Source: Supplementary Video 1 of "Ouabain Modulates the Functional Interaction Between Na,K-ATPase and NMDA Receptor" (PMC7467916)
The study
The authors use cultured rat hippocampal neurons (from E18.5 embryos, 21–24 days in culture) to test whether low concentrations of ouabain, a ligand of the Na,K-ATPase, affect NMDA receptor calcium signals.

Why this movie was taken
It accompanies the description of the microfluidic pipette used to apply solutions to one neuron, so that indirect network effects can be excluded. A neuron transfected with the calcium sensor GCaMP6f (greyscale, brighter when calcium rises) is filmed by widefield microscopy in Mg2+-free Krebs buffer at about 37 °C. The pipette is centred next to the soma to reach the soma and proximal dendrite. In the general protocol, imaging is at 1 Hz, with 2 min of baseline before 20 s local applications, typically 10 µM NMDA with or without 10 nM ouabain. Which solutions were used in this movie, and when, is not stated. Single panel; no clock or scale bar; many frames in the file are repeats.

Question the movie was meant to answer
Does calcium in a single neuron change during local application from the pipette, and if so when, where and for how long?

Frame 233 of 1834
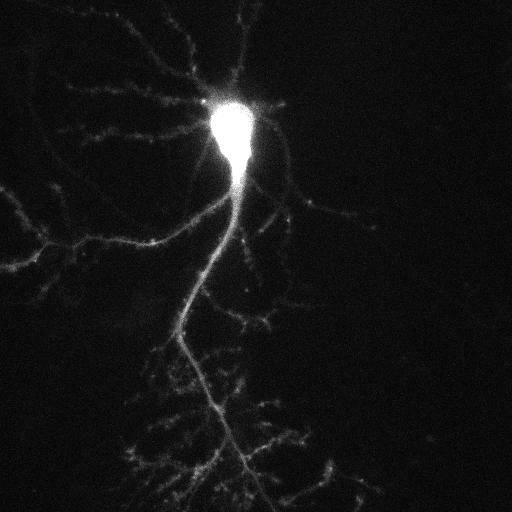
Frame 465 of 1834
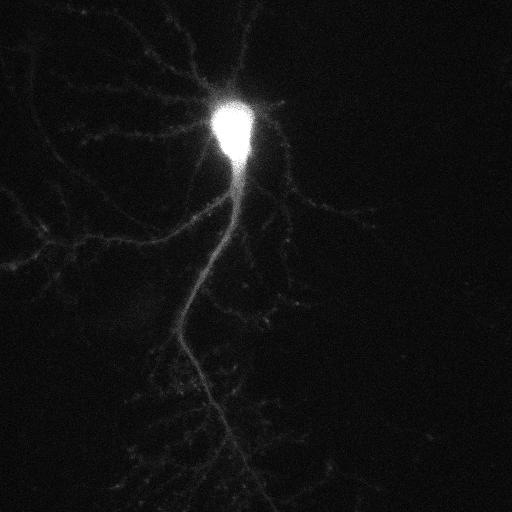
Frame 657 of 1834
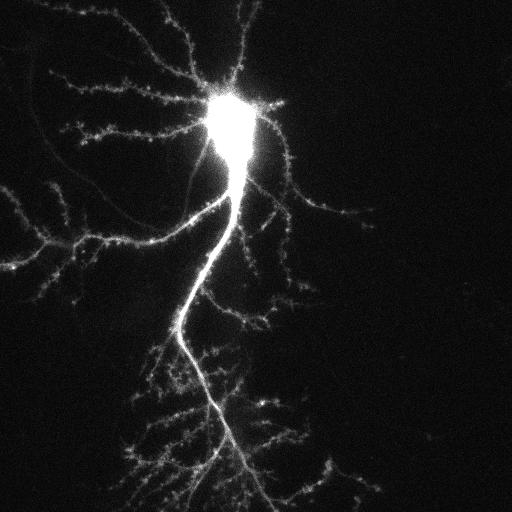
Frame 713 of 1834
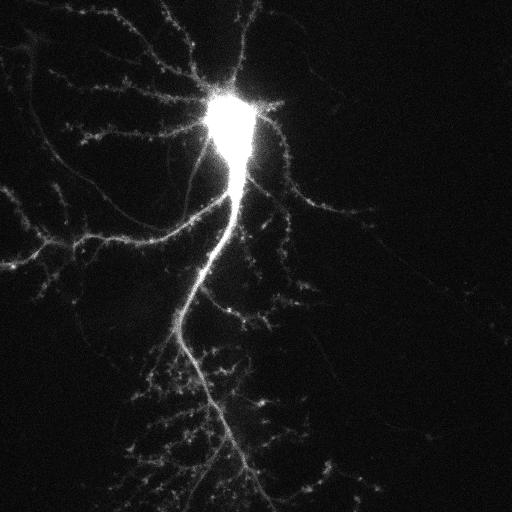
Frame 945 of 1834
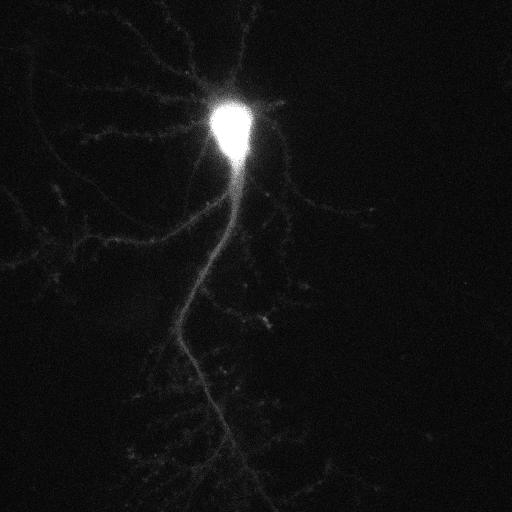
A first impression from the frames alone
The NMDA plateau is absent or small whenever ouabain is in the solution and returns at the next NMDA-alone application. Seen: NMDA alone (181, 421, 661, 901, 1021, 1381) holds these dendrites at about three to five times their earlier level for about 20 frames. NMDA+ouabain (301, 541, 781, 1141, 1261) sustains at most about 1.8 times. The solutions are interleaved and the dendrites' resting floor is steady, so rundown and bleaching explain this poorly. 661 and 1381 (NMDA) against 1141 and 1261 (with ouabain) are the cleanest comparisons. Inference: if this is pharmacology, damping starts within one co-application without pre-exposure and reverses within about 120-240 frames. That is fast for nanomolar ouabain binding to and leaving a pump. Simple pump block would raise sodium and slow exchanger-driven clearance, so it predicts the opposite sign. Unequal delivery from two pipette wells would look the same.

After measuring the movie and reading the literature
Ouabain reversibly blunts NMDA calcium, as already published
In one filmed neuron, all six NMDA puffs gave a sustained calcium rise in the dendrites nearest the pipette and all five puffs labelled NMDA plus ouabain gave a much smaller one, which is what the paper itself reports; the movie cannot rule out weaker delivery of the ouabain solution.

The controls that would decide the cause, a well swap and a tracer, are not in this movie and cannot be run. What follows concerns one cell.

The neuron fires frequent calcium bursts that fill its whole tree. On top of these the pipette produces a sustained rise confined to the dendrites above and to the right of the soma. The two must be separated: at frame 301 (NMDA+ouabain) the dendrites brighten threefold, but so do the trunk and distant branches, so that is a burst.

I predicted the near dendrites from the far ones and kept the remainder. Six of six NMDA applications leave 1.7-2.5 baseline units; five of five NMDA+ouabain applications leave 0.13-0.36, against a null maximum of 0.28 (exact p = 0.0022). The separation holds in 12 of 12 analysis variants in these two regions, with an 85-89% reduction. It is inconsistent in the trunk, farther right and left dendrites, where 10 uM NMDA itself does little. The response returns at the next NMDA application in 4 of 4 cases, so rundown is a poor account.

Three measurements cut against the first wording. A small response survives in 2 to 4 of 5 ouabain applications, depending on the measure, so 'absent' is too strong. The response lags the NMDA label by 4-16 frames, and at 661 outlasts it. The resting trunk falls about 20%, so the floor is not quite steady.

The likeliest cause is the pharmacology the authors describe. But the solutions come from different wells, timing varies, and the reduction exceeds the paper's mean somatic effect. The evidence against a well artefact is in the paper: bath perfusion with 1 and 5 nM ouabain agrees, local application reduces the response in 35 paired cells, and repeated NMDA does not change it.

The kinetic argument is inference; binding is not measured. The sign is opposite to the slower calcium clearance reported with 10 uM ouabain. Low-dose ouabain lowering NMDA calcium is also reported in cortical neurons, with an explanation involving the sodium-calcium exchanger and membrane cholesterol.

None of this is new. The paper calls the effect 'local, immediate, and rapidly reversible', and the legend of Supplementary Fig. 1 describes the same alternating sequence with dendrite traces; its images could not be opened. The finding is real in this movie and already in the source paper, so I score it low.

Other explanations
1. Weaker delivery from the ouabain well (about 25% as the main cause in this movie). For: different wells of one pipette; variable onset; reduction larger than the paper's mean. No tracer or well-swap control turned up when the paper and supplement were searched. Against: bath perfusion agrees. Test tried: flow-induced shift of dendrites; none in any application, NMDA included, so it has no positive control and says nothing.
2. Rundown, bleaching or desensitisation (under 3%). For: resting trunk falls about 20% and the last NMDA response (1.72) is the smallest. Against: it equals the first (1.76), and 4 of 4 returns recover.
3. Spontaneous bursts (under 2%). They do confound raw values (301), but the difference survives their removal.
4. Shifted labels (under 3%). Shifts up to 16 frames exist; a 44-frame search finds no hidden plateau after 5 of 5 ouabain labels.
5. Simple pump block that slows calcium removal predicts the opposite sign; slower clearance occurs with 10 uM ouabain in suprachiasmatic neurons. Not favoured.

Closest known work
PMC7467916 (source; opened) is the nearest: same finding, protocol, onset and reversibility. Left as new: nothing of substance; only per-application dendritic numbers for this one cell.
PMC10417153 (opened in passages): 0.5-1 nM ouabain lowers NMDA-evoked calcium in cortical neurons and slices. Differs: 100 uM NMDA, ouabain added on top, cholesterol-dependent, explained by receptor, exchanger and pump together.
PMC12466959 (opened in passages): 1 nM ouabain reduces LTP and raises EPSCs; no NMDA puffs.
PMC10095050 (opened in passages): 10 uM ouabain slows calcium clearance after glutamate.
PMC7464744 (opened in passages): 0.1-1 nM ouabain in homocysteine and glutamate insults.
Known only through the source's discussion, not opened: Song, Thompson and Blaustein (ouabain pretreatment augments glutamate calcium signals); Sibarov et al. (1 nM ouabain lowers NMDA calcium over about 5 min).

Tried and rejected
Raw median during the label: groups overlap because of bursts and late onset. Flow displacement as a delivery marker: nothing above jitter in either condition, so uninformative. Background brightness: follows cell brightness. Spatial maps: NMDA lights the upper and right dendrites like 100 uM NMDA; the faint ouabain maps cannot separate weak delivery from damping. Extending the claim to the trunk, farther right and left dendrites: separation is inconsistent there. Soma saturated area: only a crude, burst-contaminated proxy. My first report gave one null-window count inconsistently and said a response remained in 'most' ouabain applications; both are corrected here.

